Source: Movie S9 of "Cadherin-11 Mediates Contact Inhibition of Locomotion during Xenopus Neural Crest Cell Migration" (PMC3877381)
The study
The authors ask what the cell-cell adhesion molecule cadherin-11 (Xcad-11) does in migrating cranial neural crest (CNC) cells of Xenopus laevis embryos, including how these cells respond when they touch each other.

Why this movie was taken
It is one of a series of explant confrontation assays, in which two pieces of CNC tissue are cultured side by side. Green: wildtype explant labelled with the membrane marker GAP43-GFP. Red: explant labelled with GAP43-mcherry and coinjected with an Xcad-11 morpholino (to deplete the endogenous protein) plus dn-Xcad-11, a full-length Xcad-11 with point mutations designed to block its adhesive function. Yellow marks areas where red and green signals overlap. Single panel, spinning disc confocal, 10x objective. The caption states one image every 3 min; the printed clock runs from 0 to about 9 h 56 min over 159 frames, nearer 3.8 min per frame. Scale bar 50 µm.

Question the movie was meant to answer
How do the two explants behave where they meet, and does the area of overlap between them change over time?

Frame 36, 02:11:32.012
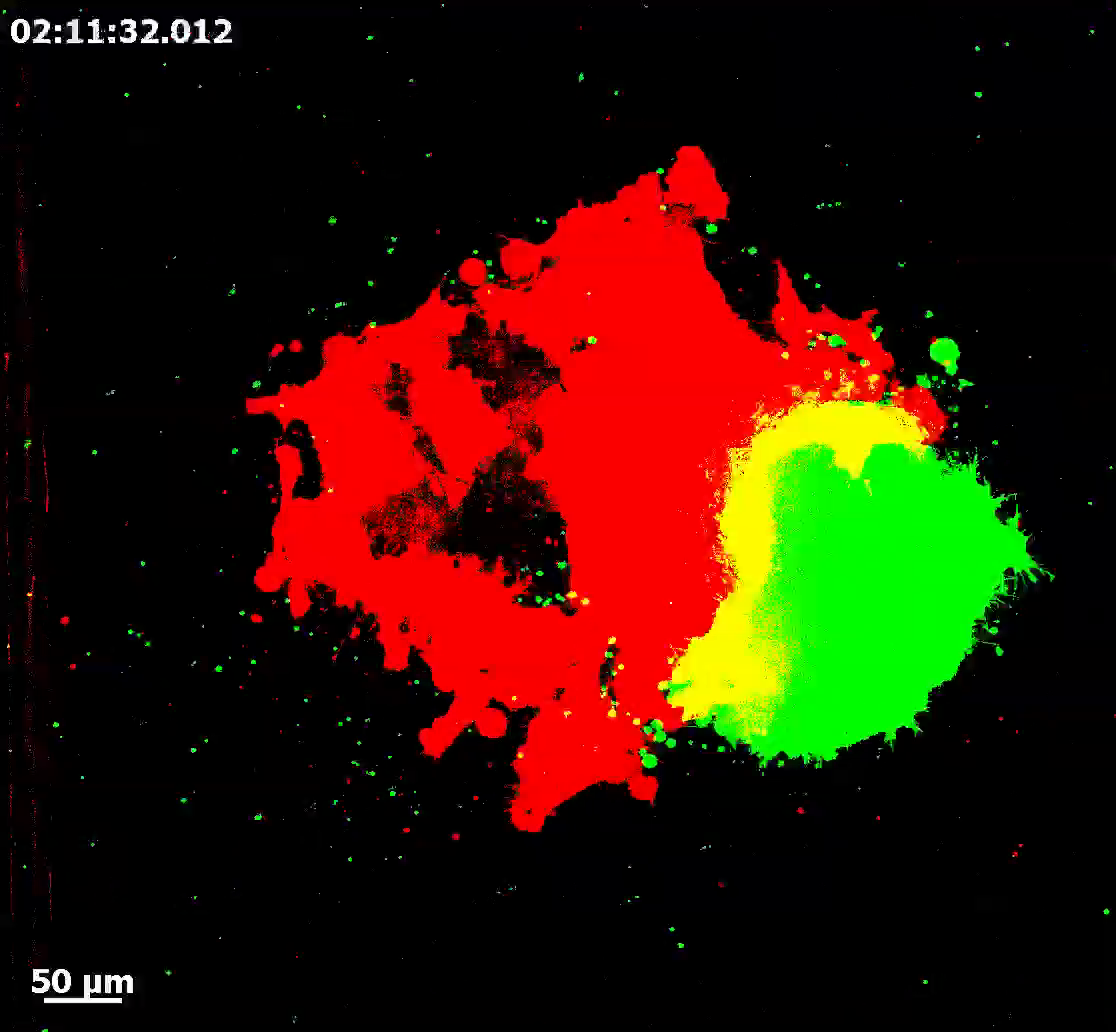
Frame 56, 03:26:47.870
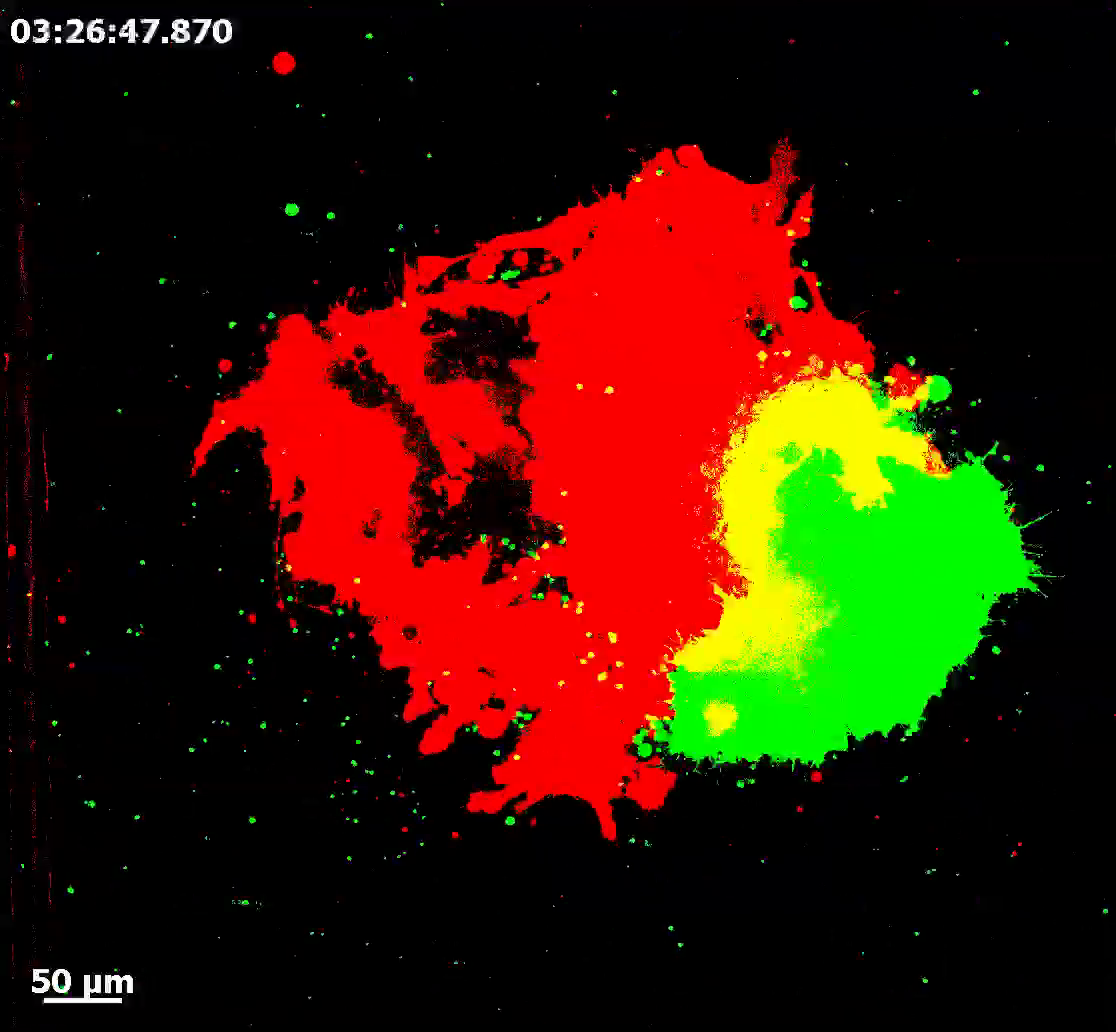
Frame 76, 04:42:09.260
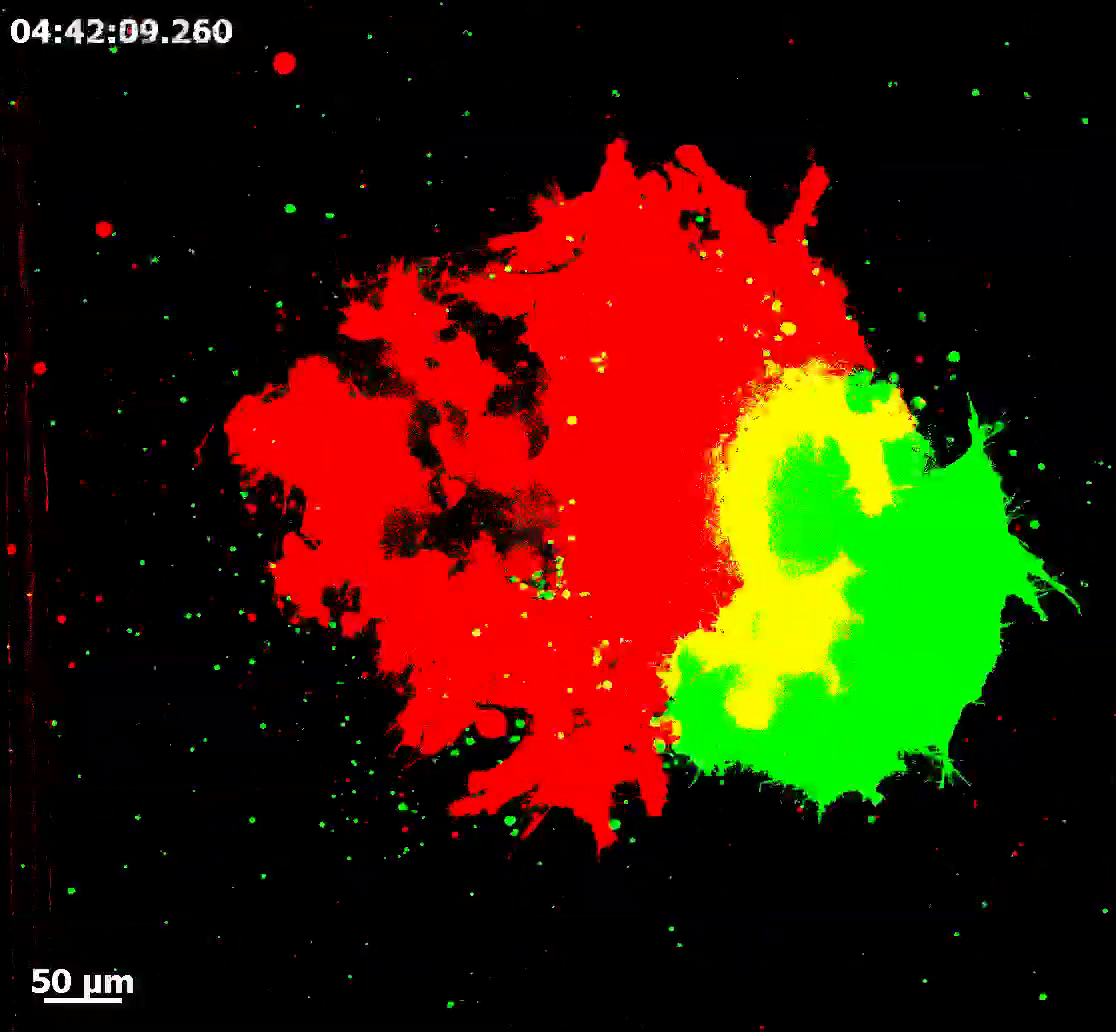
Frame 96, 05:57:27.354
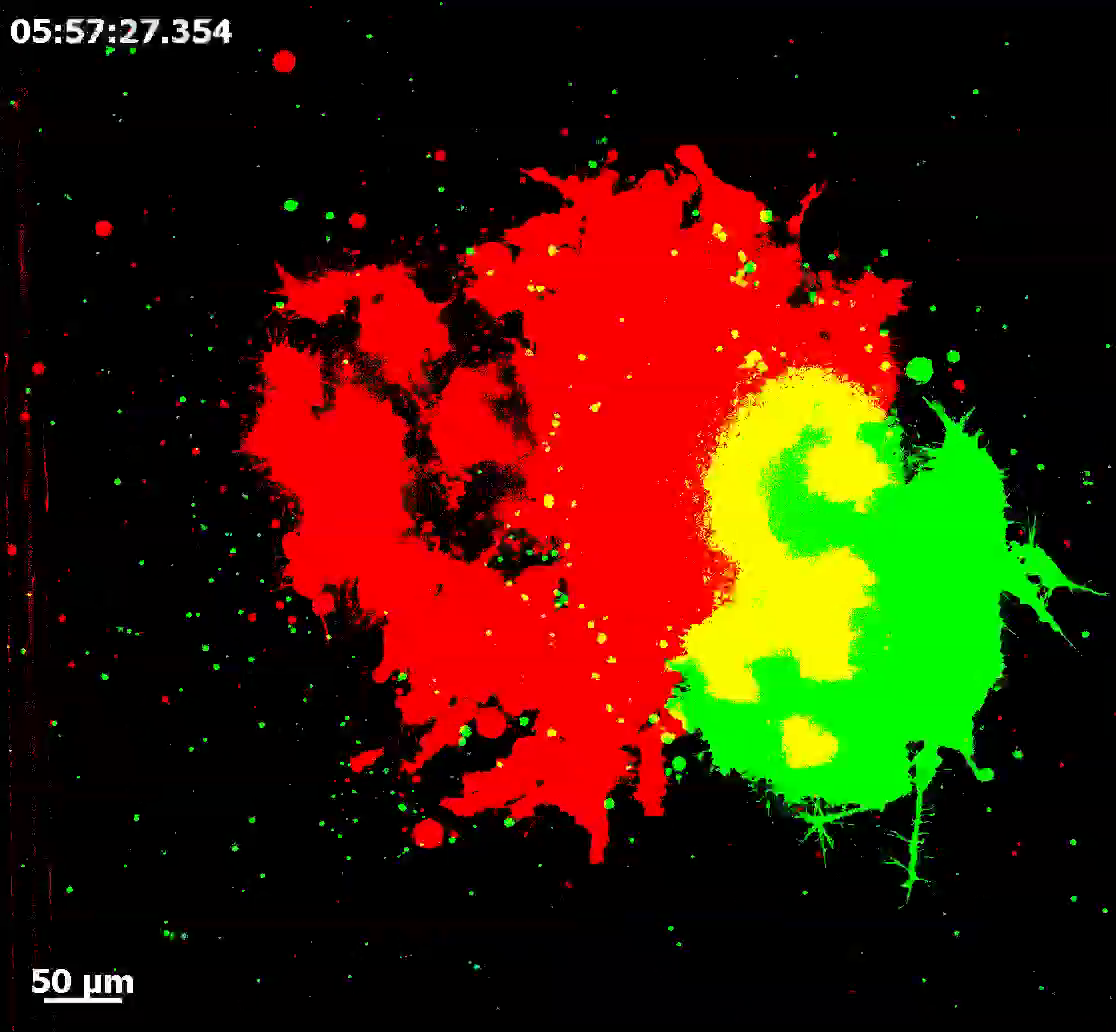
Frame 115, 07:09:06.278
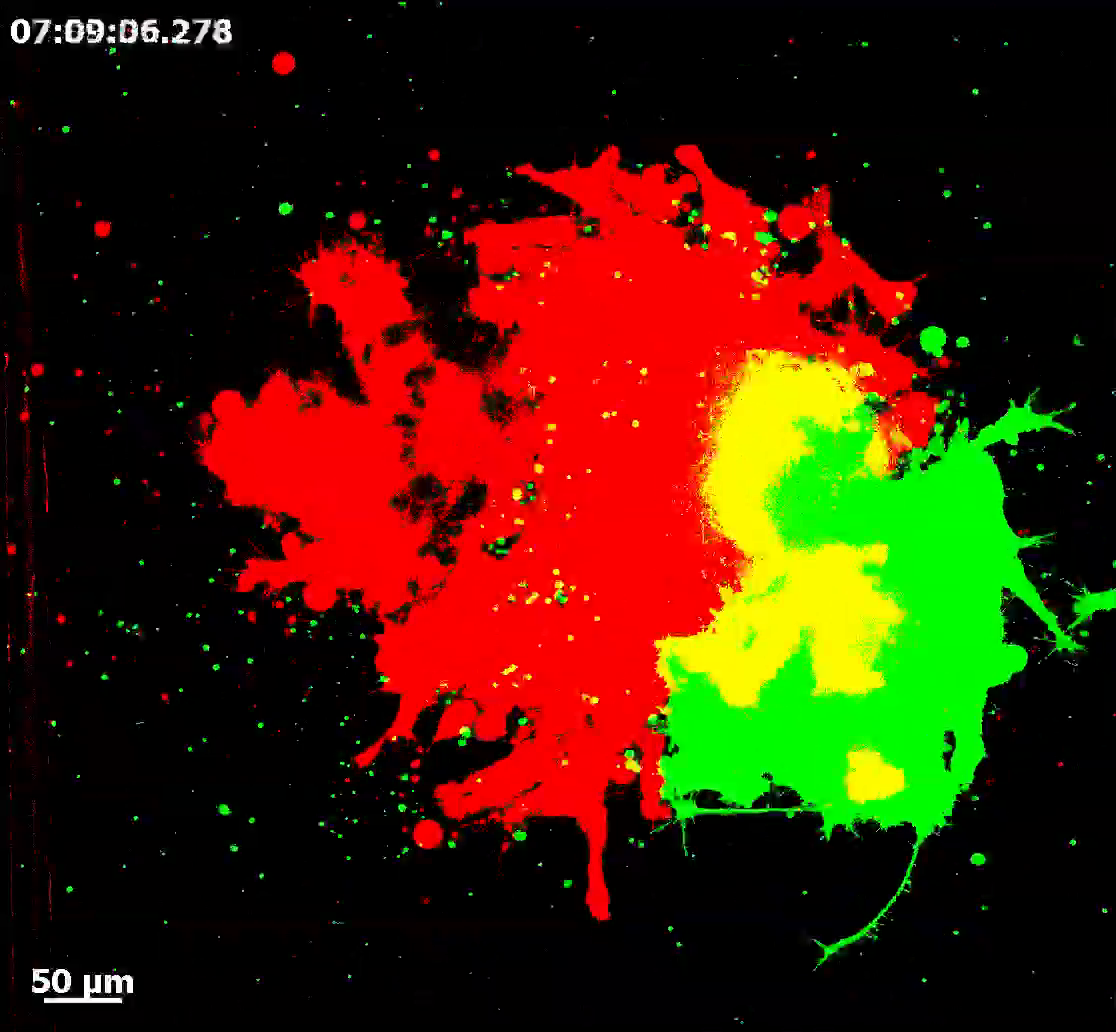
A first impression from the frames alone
After about 2 h, overlap grows almost only into the wildtype side, while the GFP limit inside impaired tissue barely moves. Seen: wildtype signal advances into impaired territory by about 2 h, and then its outer limit stays roughly where it is for nearly 8 h. mCherry signal moves from a shallow band to far inside the wildtype area. The interpenetration is therefore mostly one-way, although the lost homophilic bond should affect cells on both sides of the border. Inference: simple failure of mutual repulsion predicts more symmetric mixing. Established: in tissue-sorting theory, a less cohesive population tends to surround or spread over a more cohesive one. Impaired cells wrapping the wildtype shoulder would fit that as well as failed contact inhibition. The larger impaired explant may also simply supply more cells.

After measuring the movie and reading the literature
Explant overlap grows both ways, not one way
In this one pair, adhesion-impaired cells reach deeper and as separate cells into the normal tissue, but after two hours the net ground gained is nearly equal on the two sides, so the claimed one-way invasion is mostly not there.

When a normal neural crest explant meets one whose cadherin-11 adhesion is blocked, the two overlap. The first reader proposed that after two hours the overlap grows almost only into the normal side while the normal tissue stops. The test that matters came out against this. From frame 36 to the end, the net area gained (entered minus vacated) is 5,980 µm² for the impaired cells and 5,055 µm² for the normal ones; counted from frame 1 or 119 the normal side leads. The GFP limit also keeps moving: its upper lobe advances about 30 to 50 µm at every threshold tried, although blur at that edge may contribute.

Part of the observation stands. Gross entry by impaired cells is larger, 9,287 against 5,686 µm², because they also vacate more ground, 3,307 against 631 µm². They reach deeper, 101 against 38 µm at the 95th percentile, and end as four islands over 340 µm² inside the normal tissue. Along the lower border the GFP edge is indeed pinned. Stage drift is small and early.

The other movies give no rule. Of three other high-overlap pairs, S6 and S7 favour the impaired side and S10 the wildtype, mostly early. In S6 the whole morphant mass moves onto a static wildtype one and in S7 the wildtype moves away, so movement of the explants confounds both. In the wildtype pair S5 the sign flips with the reference frame, so this measure can make a bias from movement alone. Each condition is a single movie.

The best account, at about 0.65 for this movie, is failed contact inhibition with two-way spreading: impaired cells as moving fingers and single cells, normal tissue as a slow smooth front. The cause is inferred; no cell was tracked, and the decisive pairs (both impaired, swapped labels, matched sizes) do not exist here. Envelopment of the more cohesive tissue is not excluded, but nothing here requires it.

The paper reports total overlap (24.6%, n = 10), shows this pair in Fig S3B and averages the two sides. Its captions for S7 and S10 note single impaired cells invading the other tissue. With N-cadherin blocked, explants also invade each other, and Ptk7 morphants are invaded by normal cells, the opposite direction. What is left as new is a per-side split for one movie, and it is close to balanced.

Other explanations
1. Less cohesive tissue spreads over more cohesive tissue (about 0.12). For: early red wrapping of the upper shoulder; deeper red reach. Against: near-equal net gain in S9; in S6 the wildtype is the side that forms a crescent. S6 cells lack protrusions, so that is not a clean test, and cohesion was never measured.
2. Larger red explant supplies more cells (about 0.1 as main cause). For: red/green area 2.4 at frame 36. Against: S6 (0.80) and S7 (1.05) favour red without a large red explant, and S8 (1.71) hardly overlaps. Size was not tested within one condition.
3. Whole-explant movement, projection or blur (about 0.13 as main cause in S9). For: saturated projection; blurred upper GFP edge; explant shifts distort S5, S6 and S7. Against in S9: small stage drift, threshold-stable edge advance, discrete red islands.

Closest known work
Nearest: PMC3877381 (source; text passages and figures opened). Same movie and increased overlap, and single-cell invasion noted for S7 and S10. Left as new: only the split by side for S9, which comes out near balanced on net area.
PMC2913244 (passages opened): N-cadherin blocked in one or both explants; groups "invade each other". Same kind of two-way result; no per-side measure in the passages read.
PMC8431534 (passages opened): Ptk7 morphant explants are invaded by control NC, so one-sided invasion, in the opposite direction, is described in this assay.
PMC12083869 (passages opened): restates that result; Trio morphants are not invaded.
PMC4552721 (passages opened): total overlap and boundary straightness, not direction.
PMC5537356 and PMC7788919: abstract openings in search results only, not opened.

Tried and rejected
My first reading, that overlap growth favours the wildtype side about 2 to 1, used gross entry only; subtracting withdrawn area reduced it to 54:46. Stage drift as cause: rejected. Threshold: direction of gross entry unchanged at 60, 128 and 200. Explant size as a predictor across S6-S8: not supported, but conditions differ. Edge-length ratio: above 1 in S9 and in S10 where green enters more, so it does not report direction. S10 counted from frame 16 on gives gross red shares of 51-57%, so its reversal is mostly early. A check debris tracking failed, replaced by; a check crashed after two thresholds, rerun as a check.

